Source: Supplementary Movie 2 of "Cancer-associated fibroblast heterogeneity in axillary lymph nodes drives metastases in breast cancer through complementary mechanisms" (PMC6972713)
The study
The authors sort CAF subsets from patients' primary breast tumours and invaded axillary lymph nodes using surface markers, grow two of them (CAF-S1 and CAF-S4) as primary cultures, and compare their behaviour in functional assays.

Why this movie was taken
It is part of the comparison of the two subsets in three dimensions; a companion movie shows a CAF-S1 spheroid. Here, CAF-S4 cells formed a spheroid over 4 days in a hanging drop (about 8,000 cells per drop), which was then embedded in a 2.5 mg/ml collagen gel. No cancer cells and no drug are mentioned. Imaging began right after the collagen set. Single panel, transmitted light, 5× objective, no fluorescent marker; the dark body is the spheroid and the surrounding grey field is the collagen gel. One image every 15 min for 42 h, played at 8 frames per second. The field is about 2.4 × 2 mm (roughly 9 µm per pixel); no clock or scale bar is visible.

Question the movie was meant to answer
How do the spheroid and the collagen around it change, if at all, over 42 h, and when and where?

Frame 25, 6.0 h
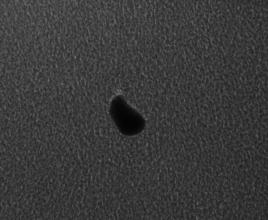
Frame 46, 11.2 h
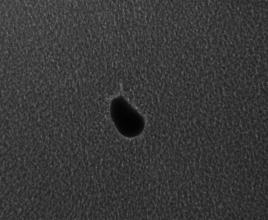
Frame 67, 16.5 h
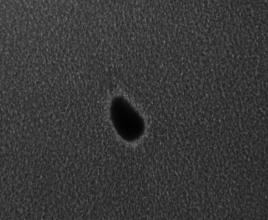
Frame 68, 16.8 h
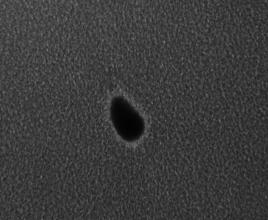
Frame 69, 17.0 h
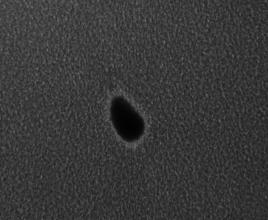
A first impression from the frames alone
Steady contraction of the gel without shrinkage of the spheroid. Collagen flows in at about 2 µm/h for some 33-36 h, while the core's outline grows by about a quarter after a small early loss. A spheroid that simply shrinks and drags its matrix along would not do this. Surface or fringe cells reeling collagen in hand over hand would explain it. So would core flattening combined with shrinkage in depth, which a single projection cannot exclude. The near-constant rate, despite a widening fringe, also suggests that pull does not simply scale with the number of invading cells. It may be limited by gel resistance or motor speed.

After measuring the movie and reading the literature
Fibroblast ball pulls in gel without shrinking
In one film, a ball of contractile tumour fibroblasts drew the surrounding collagen in by roughly 65-100 micrometres over 42 hours while its own dark outline grew by about a quarter, so in this view the gel was gathered towards the ball and not simply dragged in by a shrinking outline.

What cannot be tested comes first: core depth, collagen density and cell contractility were not measured in this film, and there is only one spheroid per subset. What follows is about 1 of 1 CAF-S4 spheroid, contrasted with 1 CAF-S1 spheroid.

Does a fibroblast spheroid shrink and drag its matrix along, or gather matrix while staying large? The pixels favour the second. Tracking the gel's own texture shows collagen moving in by 65-100 µm over 42 h, out to more than 1 mm. Closed rings of gel points, which do not depend on drift correction, lose 23-40% of their area, and the gel between the innermost ring and the core loses about half. A synthetic control recovers an imposed motion to within about 10%. The core's outline loses 4% by 4 h, then gains 26%.

"Steady" is only partly right. Inflow starts at once, triples near the spheroid by 10-12 h, then eases. Only the direction-averaged far gel is flat, at 2.05 ± 0.10 µm/h, and that average hides sectors that speed up and sectors that slow; raw speed ranges from 0.44 µm/h below to 3.05 µm/h above. Core growth is lopsided, mostly at 8-22 h, and partly transport with the gel. Part of the late far flow is a gel-wide linear component, though convergence stays strongest near the spheroid.

The CAF-S1 film begins with comparable near-field inflow, then falls five-fold below CAF-S4 in the far field; yet its core grows more. Core outline and gel inflow are therefore separable in this pair; the subset difference itself rests on the paper's larger assays.

The best account is active hauling and compaction by surface and fringe cells, which is inferred. Myosin and ROCK inhibitors nearly abolish CAF-S4 gel contraction, but in dispersed cells. Flattening with loss of depth, or degradation of nearby collagen, remains open. Surface-tension rounding may explain the first hours. That pull does not scale with invading cells is not established: speed is not force, and compacted gel should stiffen.

The paper says from these films that CAF-S4 spheroids pull more on collagen; I found no time course of flow or core size in the figures and supplements examined. Elsewhere the behaviour is known: growing CT26 spheroids pull collagen in, with speed rising, peaking and slowing; glioblastoma spheroids can expand while gel contracts; single smooth muscle cells haul collagen at near-constant speed. What remains is a larger, longer-range fibroblast example of a known behaviour.

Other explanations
1. Core flattens in plane and shrinks in depth (about 20% as a contributor; 10% as main driver). For: single projection; notch closure and fixed long axis show reshaping. Against: keeping volume constant would need a depth loss of roughly a fifth, and inflow continues after the outline nearly stops changing at about 22 h. Not excluded.
2. Surface-tension rounding (elastocapillary): plausible for 0-6 h only (about 45% for that phase). For: outline -4%, notch closes, both subsets show early inflow. Against: later inflow comes without outline loss.
3. Core growth is optical: compacted gel or crowded cells darken the rim (about 35% for part of the +26%). Blur alone is unlikely: edge width is 5.3 px at 0 h and 4.8 px at 42 h, although it does widen from a minimum of 3.5 px near 10-12 h, during core growth.
4. Whole-gel shrinkage, sliding, evaporation or magnification drift: about 10% as main cause, perhaps about a quarter of late far-field speed. For: a linear term reaches 0.6 µm/h at 540 µm, about 1 µm/h downward drift, off-spheroid late centre, N-S asymmetry. Against: linear term about zero early; divergence concentrates near the spheroid.
5. Stationary pattern or registration error: rejected (<2%) by the warp control and closed-ring test.
6. Proliferation: possible minor contributor; Fig. 4a doubling times of about 2-4 days are longer than the 8-22 h growth phase.
7. Collagen degradation instead of compaction at the spheroid: not testable here.

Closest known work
Nearest: PMC4896628 (opened): CT26 carcinoma spheroids grow while collagen 30 µm away is pulled in; contraction speed plotted over 66 h, rising to a peak at about 30-33 h then slowing, sometimes to a plateau. Same: inflow with a non-shrinking spheroid, and a rise-peak-decline time course. Differs: proliferating cancer cells; about 14 µm average displacement against 65-100 µm here; no contraction at about 300 µm against >1 mm here. Left as new: a CAF-S4 example with longer reach and larger displacement.
PMC11069407 (opened): glioblastoma spheroids; gel contracts inward whether the spheroid shrinks or expands, matrix accumulating at its surface. Differs: about 2 h, pre-invasion, drug-induced expansion, elastocapillary/poroelastic account.
PMC3382645 (opened): single vascular smooth muscle cells 'haul up' collagen at relatively constant speed after a 2-3 h lag, over at least 300 µm; the authors argue that contraction of an attached cell cannot do this. Differs: single cells.
PMC7192581 (opened): same brightfield PIV round tumour spheroids; inward deformation grows monotonically.
PMC10585335 (opened): negative correlation of collagen deformation with invasion in cancer spheroids, the same direction as S4 against S1 here (1 spheroid each).

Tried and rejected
Free-centre power-law fits without drift: unstable early (centre outside the field), not used for rates. Core edge width from a 20-80% profile returned NaN; replaced by 25-75%. Ellipsoid core volume (10.8 to 13.8e6 µm³) rejected because depth is unseen. The 25% threshold core area rejected because the core itself darkens early. Innermost ring (225-360 µm) not used for rates: it overlaps fringe and core edge; likewise late CAF-S1 rings inside its fringe. First 2 h lag has a 3-4 µm/h stage shift. A uniform far-field set point was tested by sector and not upheld: the flat mean hides opposing slopes. Fringe correlations use few, trending points.

